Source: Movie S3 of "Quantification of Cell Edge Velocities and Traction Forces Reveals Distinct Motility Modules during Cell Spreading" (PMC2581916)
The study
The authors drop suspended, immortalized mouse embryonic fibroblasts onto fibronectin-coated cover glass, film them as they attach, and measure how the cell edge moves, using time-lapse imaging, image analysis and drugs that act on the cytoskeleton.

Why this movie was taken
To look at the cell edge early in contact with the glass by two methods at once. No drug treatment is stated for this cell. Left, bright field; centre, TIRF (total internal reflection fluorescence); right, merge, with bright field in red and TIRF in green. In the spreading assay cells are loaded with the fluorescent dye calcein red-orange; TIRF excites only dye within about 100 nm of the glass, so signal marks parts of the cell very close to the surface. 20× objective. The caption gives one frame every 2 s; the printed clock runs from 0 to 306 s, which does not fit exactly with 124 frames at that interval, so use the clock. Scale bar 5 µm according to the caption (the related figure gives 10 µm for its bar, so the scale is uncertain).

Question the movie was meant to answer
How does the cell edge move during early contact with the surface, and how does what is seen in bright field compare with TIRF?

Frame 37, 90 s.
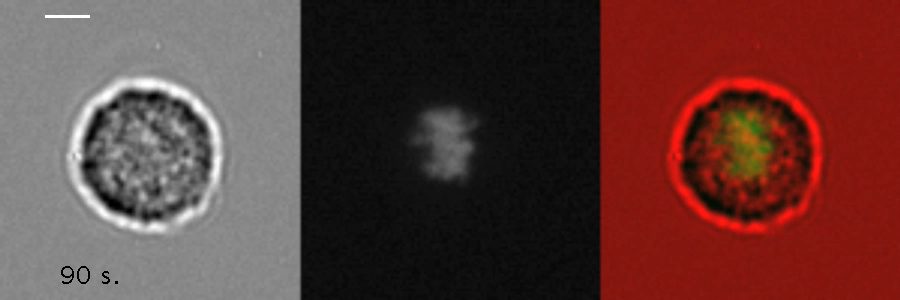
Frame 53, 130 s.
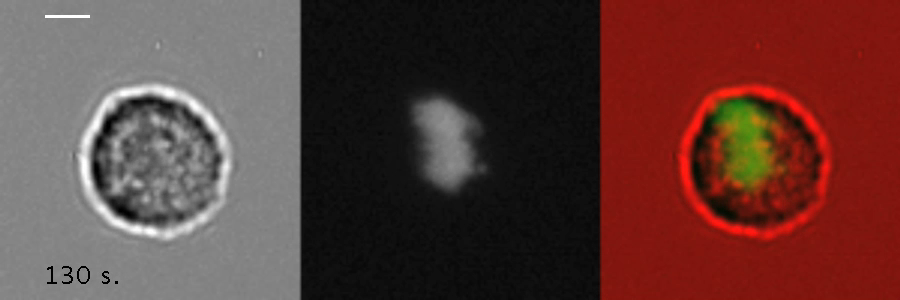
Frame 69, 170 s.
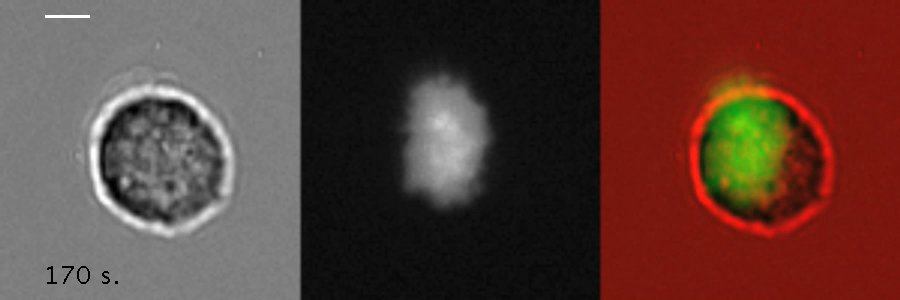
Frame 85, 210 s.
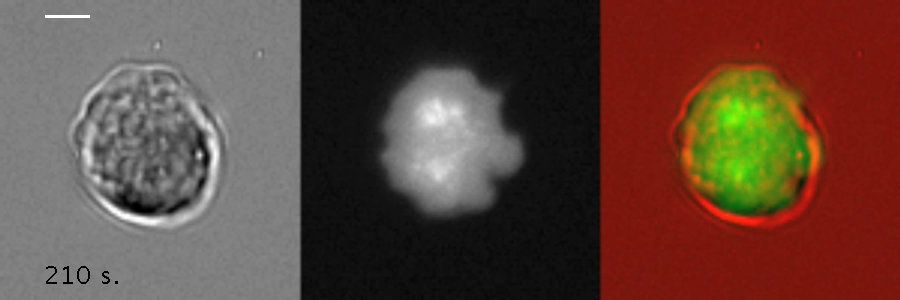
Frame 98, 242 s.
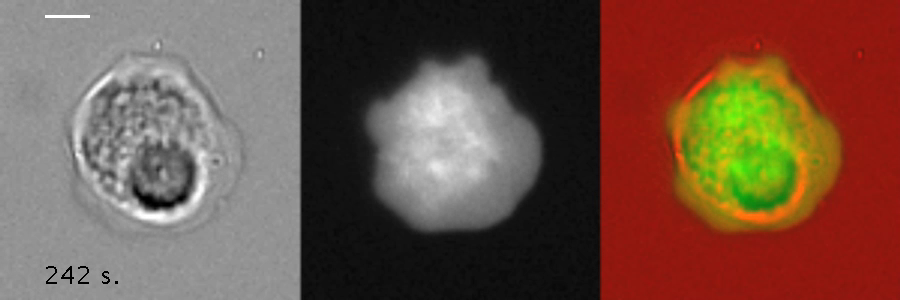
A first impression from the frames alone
Membrane swells out above the glass first and contact then jumps out beneath it. Seen in frames: domed outlines appear past the refracting margin from about 162 s, with calcein up to 2 µm behind; between 174 and 176 s the TIRF edge crosses much of that gap in one interval, and granular cytoplasm enters the lobes from about 190 s. Inference: bleb inflation followed by membrane landing, so the leaps in TIRF may record the landing of pre-formed membrane and not the speed of protrusion itself. No visible retraction follows, unlike many free blebs, perhaps because adhesion captures them.

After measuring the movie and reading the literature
Cell blisters and glass contact advance together
In one spreading fibroblast, thin blister-like lobes pop out past the rounded body, and in none of the 7 leaps where both edges could be timed did the lobe clearly come before the glass contact along most of its width, although 4 other leaps could not be tested.

Tests missing or adverse come first. Membrane height, actin and faster imaging, which would settle landing against growth along the glass, do not exist for this cell. Timing was not repeated at several thresholds, nor with an artificially delayed series. Four of eleven leap clusters gave early bright-field scores but overlap the margin, its halo or a passing object, so they neither support nor refute the claim.

What is seen: this fibroblast's contact grows by sudden local steps. From about 162 s thin outlines emerge at its upper end, larger ones between 170 and 192 s, with TIRF leaps of 4-17 px. The named leap at 174-176 s is real, about 1.9 um in a true 2 s interval.

The first reader proposed that membrane balloons out first and contact then jumps beneath it. In the seven testable leaps, step fitting found bright field leading on most rays in none. By ray, bright field was first on two, simultaneous on sixteen and later on nine of 27. At 65-70 degrees the supposed membrane ahead of contact has the fixed radius and strength of the diffraction ring around the round body. A new outline appears there at 176-180 s, with or after contact.

One flank at 75-80 degrees does show an outline ahead, by about 0.5 um for about 12 s. It depends on the TIRF threshold, but it shows that the measurement can see a lead. The 194-196 s cluster also had a mean bright-field score of 0.45 one frame before contact. Landing therefore remains possible for a minority of leaps.

Texture enters the lobes seconds after they form, and retraction after leaps is up to about 0.4 um, so it is small but present. Both fit blebs. That these are blebs, that pressure drives them and that adhesion holds them is inference here.

In Movie S5, one cell, blebs overhang contact by 1.5-2.8 um and contact creeps out gradually, with GFP-VASP and 10 s frames. S1 cannot test early contact.

The paper titles this movie 'P0 Blebbing', shows the cell in Figure 5 and says bright-field blebs correspond to TIRF protrusion patches. In other cells it blocks blebs with a Rho-kinase inhibitor. The parts I read do not time the two edges. What remains new is that timing in one cell, at 2-4 s resolution. It agrees with the authors' reading and removes most, not all, of the evidence for landing.

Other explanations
1. Inflate first, land later, as the usual order: about 18%. For: 75-80 deg flank, early BF scores in 4 untestable clusters, overhang in S5. Against: 0 of 7 testable clusters; the 65-70 deg gap is a diffraction ring.
2. Flank lead is an imaging effect (threshold, neighbouring bleb, halo radius): about 40% for that flank.
3. Actin-driven lamellipodium: about 8%; clear lobes, leaps and pauses argue against, but no actin marker.
4. Filopodia or folds flattening: about 5%; a narrow spike at 174 s might be this.
5. Frame or display artefact making leaps: about 3%; the 174-176 s step is a normal interval and BF changes too.

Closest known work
Nearest: PMC2581916 (source, opened): same cell, blebs, bright-field/TIRF correspondence. Left as new: only the frame-by-frame timing in this one cell. PMC3728925 (opened, passages): spherical protrusions form the initial adhesion area and cytoplasm flow makes blebs that allow spreading; no outline/contact timing in passages read. PMC6391022 (opened, passages): bleb inflation with cytoplasmic inflow in zebrafish germ cells; no glass contact. PMC3989058 (opened, passages): migrating cells stabilise blebs without significant retraction. Norman et al., cited in PMC3728925, was not found in the open search and not read.

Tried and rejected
The first template test had BF leading in four clusters; set aside as untestable (margin/halo for 150, 154 and 174 s left; passing object at frame 81 for 202 s). Single-ray ridge picking locked onto noise and was replaced by near-ridge tracking and a halo control. Step fitting misses partial leads (80 deg). Its result at 60 deg is doubtful: TIRF fitted at 180 s although the edge leapt at 176 s. Late-stage edge calibration had median offset near 0 px but broad scatter. Not run: step fits at other TIRF thresholds, an artificially delayed TIRF series as a formal detection control, and any measurement of S2.

